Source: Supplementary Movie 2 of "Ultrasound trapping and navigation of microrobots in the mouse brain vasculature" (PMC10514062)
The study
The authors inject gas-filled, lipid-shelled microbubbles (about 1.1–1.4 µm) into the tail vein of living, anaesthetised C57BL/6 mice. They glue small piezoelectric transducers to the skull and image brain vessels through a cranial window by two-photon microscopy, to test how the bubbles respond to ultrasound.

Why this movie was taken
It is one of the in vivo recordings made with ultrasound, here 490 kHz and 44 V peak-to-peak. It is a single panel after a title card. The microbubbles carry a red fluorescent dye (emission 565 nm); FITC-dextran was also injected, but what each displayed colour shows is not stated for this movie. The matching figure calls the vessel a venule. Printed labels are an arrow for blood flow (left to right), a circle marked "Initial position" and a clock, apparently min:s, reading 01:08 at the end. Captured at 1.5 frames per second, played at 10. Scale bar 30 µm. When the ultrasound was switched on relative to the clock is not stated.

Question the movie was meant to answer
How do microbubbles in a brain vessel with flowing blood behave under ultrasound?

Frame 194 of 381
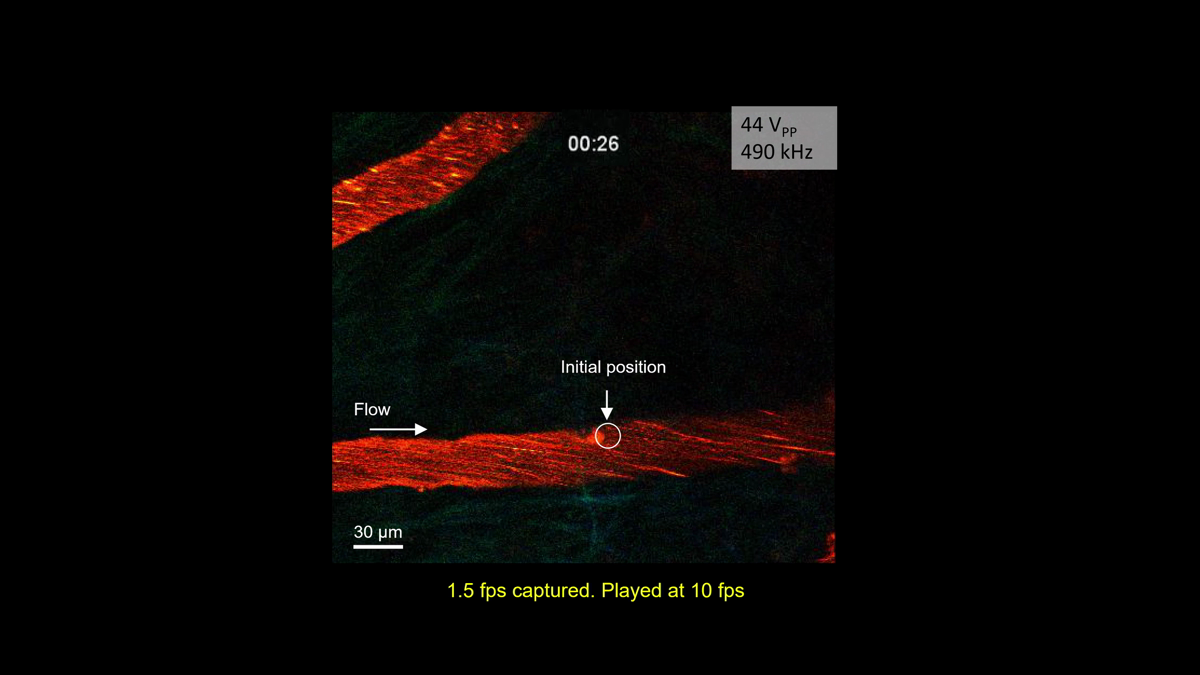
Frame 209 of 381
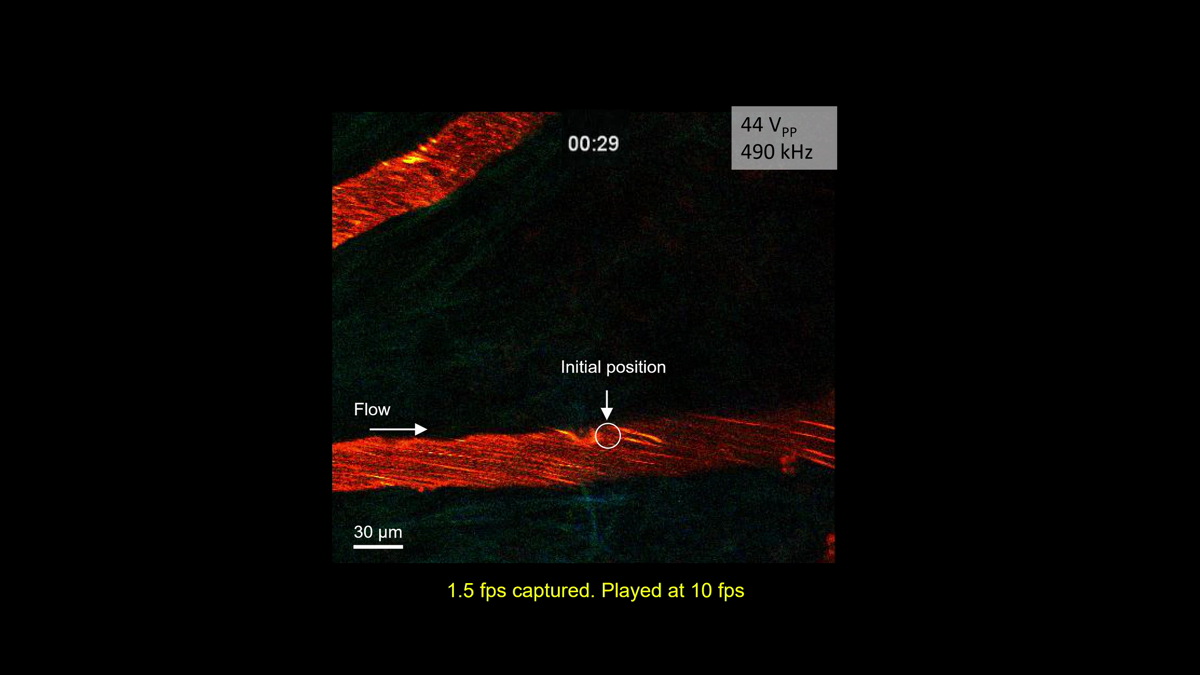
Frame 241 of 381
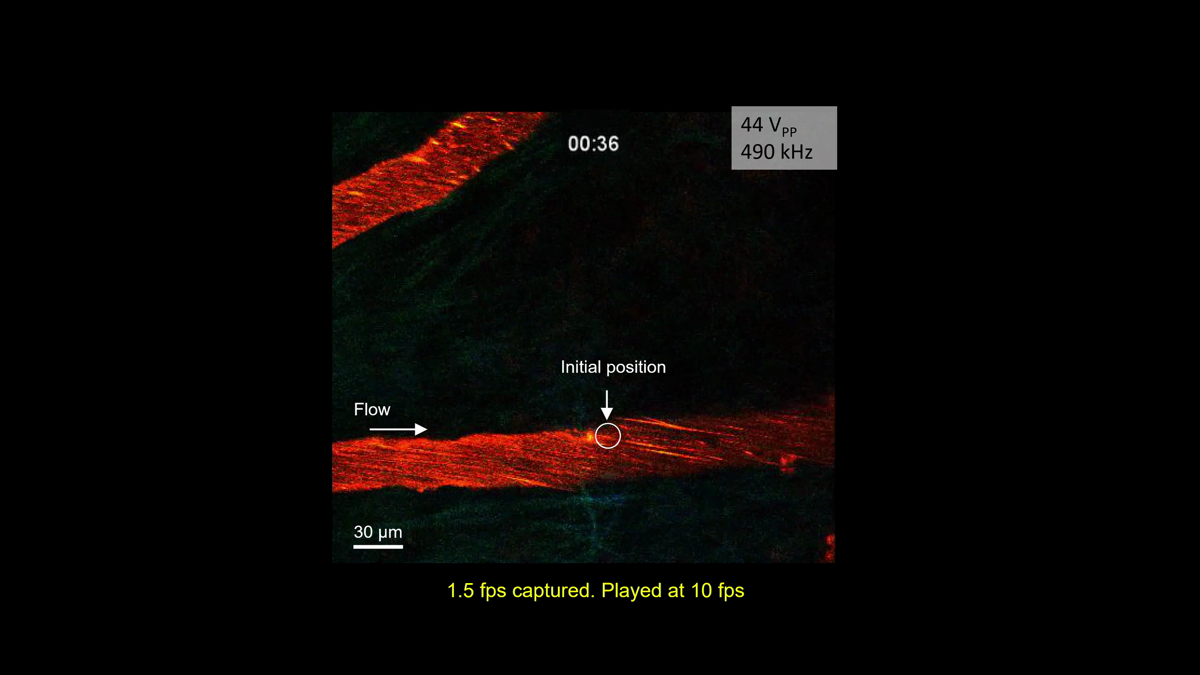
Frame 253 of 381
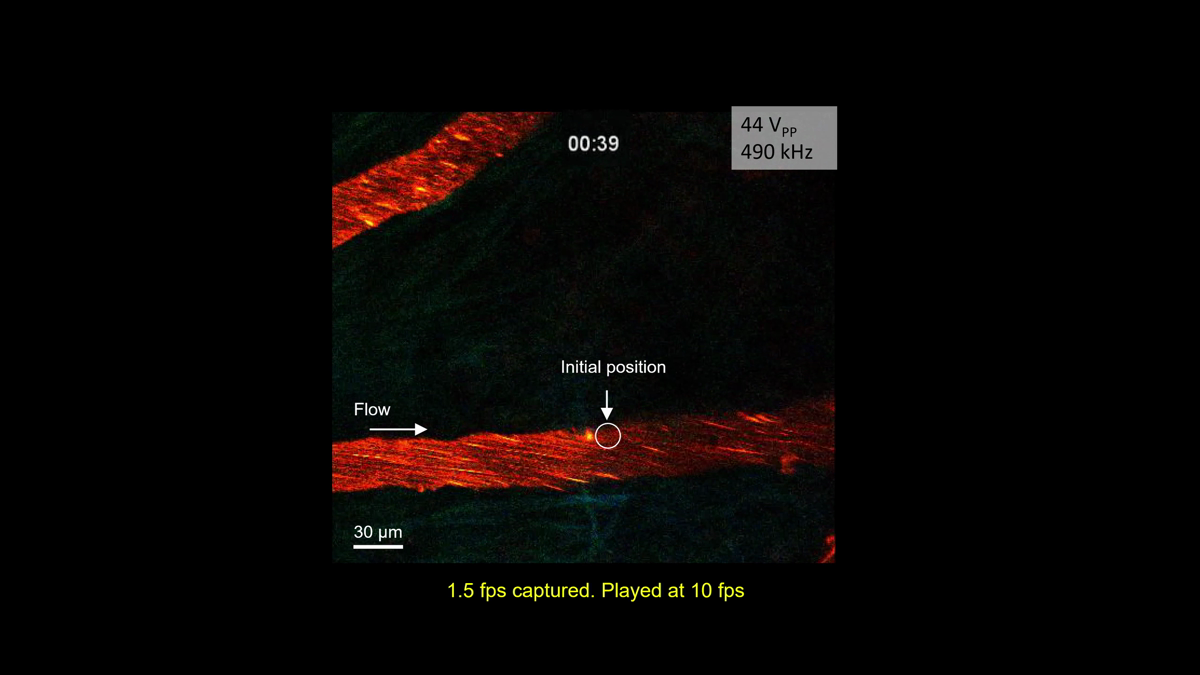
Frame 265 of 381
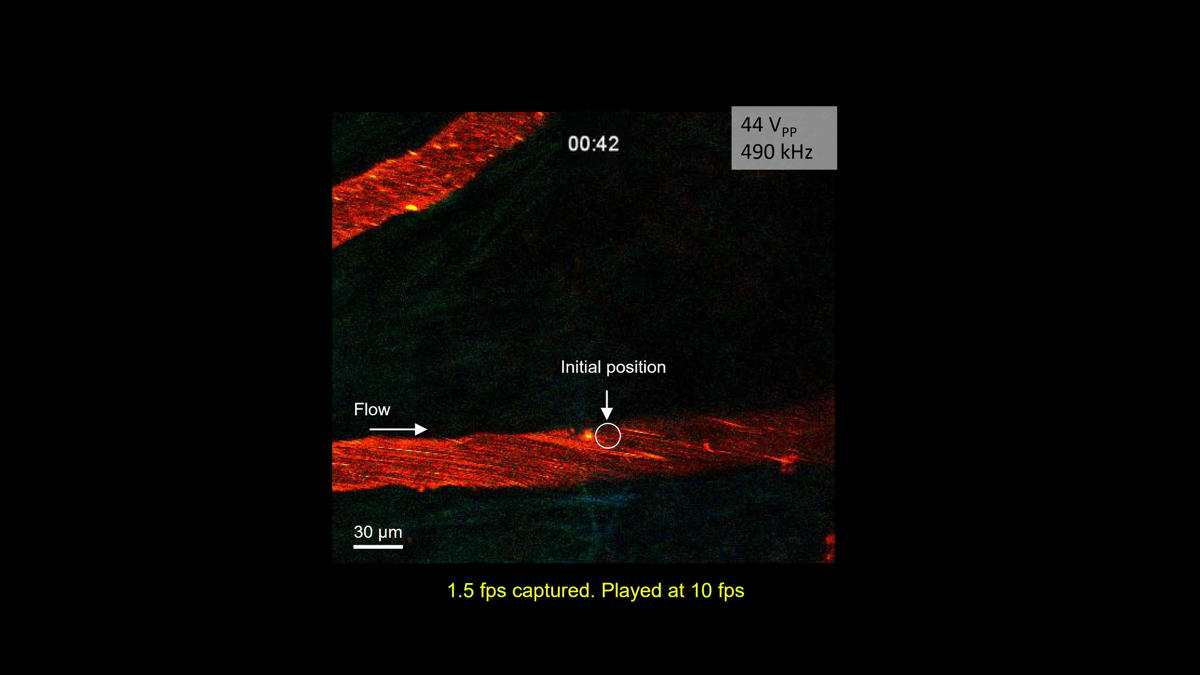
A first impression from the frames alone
The travelling body may be a two-ended structure with a dye-excluding middle, like a crawling leukocyte carrying bright material at its rear. Frames: from about 00:26 a dark notch, later with a faint spot beyond it, lies just upstream of the bright core. The core closes on the spot late in the movie, and the gap shrinks from about 6 µm to about 3.5 µm. Known: leukocytes adhere in venules, exclude plasma dye and can crawl upstream. Inference: the roughly 0.3 µm/s pace, the roughly 12 µm total length and the front-then-rear advance fit a cell with attached or ingested bubbles as well as they fit a pure bubble cluster. If so, ultrasound might act on a cell-bubble hybrid, or might not be needed for the travel. Two bubble clusters attracting each other remain possible.

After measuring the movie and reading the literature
Upstream "bubble swarm" might be a crawling cell
In one movie, the bright body said to be pushed upstream by ultrasound along a mouse brain venule is part of a slow two-ended object with a dark middle, which could be a crawling white blood cell carrying bubble dye or a bubble cluster around a gas space; the movie cannot decide.

What would settle this is missing: no leukocyte label, no separate dye channel and no sound-off interval. The cell reading is therefore untested, and it rests on one object in one movie.

What is seen is firm. The travelling body is more than a bright blob: a faint spot leads upstream, a dark notch follows, and the bright core comes last. Along the wall they form three parallel bands. They move at about 0.34, 0.30 and 0.31 µm/s and cover 18-21 µm in 68 s, staying 8-11 µm apart. Drift is under 0.4 pixel. The notch darkens each wall point it reaches before the core brightens it. Two of the first reader's details fail: the dark band is traceable from near the start, and the gap does not close steadily. Darkness alone proves nothing, since a static indentation on the same wall is deeper.

A polarised leukocyte with bubble dye at its rear would look like this: about 14 µm long, round at first and later with a dark front, at 18 µm per minute, an ordinary crawling pace (established knowledge). No bright rim is seen below the notch, as a dyed gas bubble might show, though blur could hide one. The paper reports navigation only in veins and venules and similar upstream speeds whatever the cluster size.

Other evidence goes the other way. In Movie 3, one of five persistent wall bodies travels, but its inner pockets are brighter than the lumen, so it does not repeat the dye-excluding middle: none of the three other movies does. The authors say swarms disperse at sound-off and do not form below 20 Vpp. Cluster size grows with voltage, and some clusters reach 40 µm. Fig. 7b draws a path that, by my reading, runs at about 12 µm/s and turns at a transducer switch, which no crawling cell could do. So the cell reading cannot be extended to the paper's swarms in general.

Fig. 6b shows this recording, with a green overlay hiding the structure. I found no mention of leukocytes in the passages returned or in the review file; the supplement search was weak. The nearest paper opened shows leukocyte responses straight after ultrasound with microbubbles in brain; crawling against flow is also known. What remains new is a plausible, unproven alternative for one published example. A leukocyte label with alternating sound on and off would decide it.

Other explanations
1. Bubble-only swarm with a gas void (coalesced bubble), or two clusters attracting: about 0.37. For: gas excludes dye; the authors show merging, sound-off and voltage dependence, fast steered travel elsewhere. Against: the ends keep 8-11 µm apart for 68 s without merging; no rim seen.
2. Sound-driven bubbles dragging an unlabelled adherent cell or platelet clump: about 0.15. Not separable here.
3. Drift, fixed relief or display artefact: about 0.03. The notch moves about 18 µm; drift is under 0.4 px.

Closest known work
Nearest: PMC7778596 (passages opened), two-photon imaging of rat brain with focused ultrasound and microbubbles; leukocyte responses begin immediately after sonication, and cells crawl slowly in a paravascular space, at times in a different direction from blood flow. Same: ultrasound, bubbles, brain vessels, crawling leukocytes. Differs: crawling outside the lumen; no bubble-carrying cell in the passages read.
PMC10503216 (passages opened): in vitro, 50% of neutrophils with a distinct crawling phase go against flow. Differs: no bubbles or ultrasound.
PMC9128835 (passages opened): labelled leukocytes crawl in mouse pial venules near a venous stroke. Differs: no bubbles.
PMC12936041 (abstract only): bubbles deliberately joined to neutrophils in vitro.
Bubble uptake by activated leukocytes is remembered literature that two searches did not retrieve.
Left as new: only the unproven suggestion that 1 published upstream "swarm" may be a bubble-carrying cell.

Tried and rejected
Drift, repeated frames and fixed relief as causes. Gap depth alone as evidence: a static indentation is deeper. Steady gap closing: not found. Movie 3 dark pockets as a second case: withdrawn after measurement, pockets brighter than lumen. First crops missed the body and a first core track caught the printed circle; redone with the circle masked. The measures were not calibrated on a labelled cell or a known large bubble, as none is available.

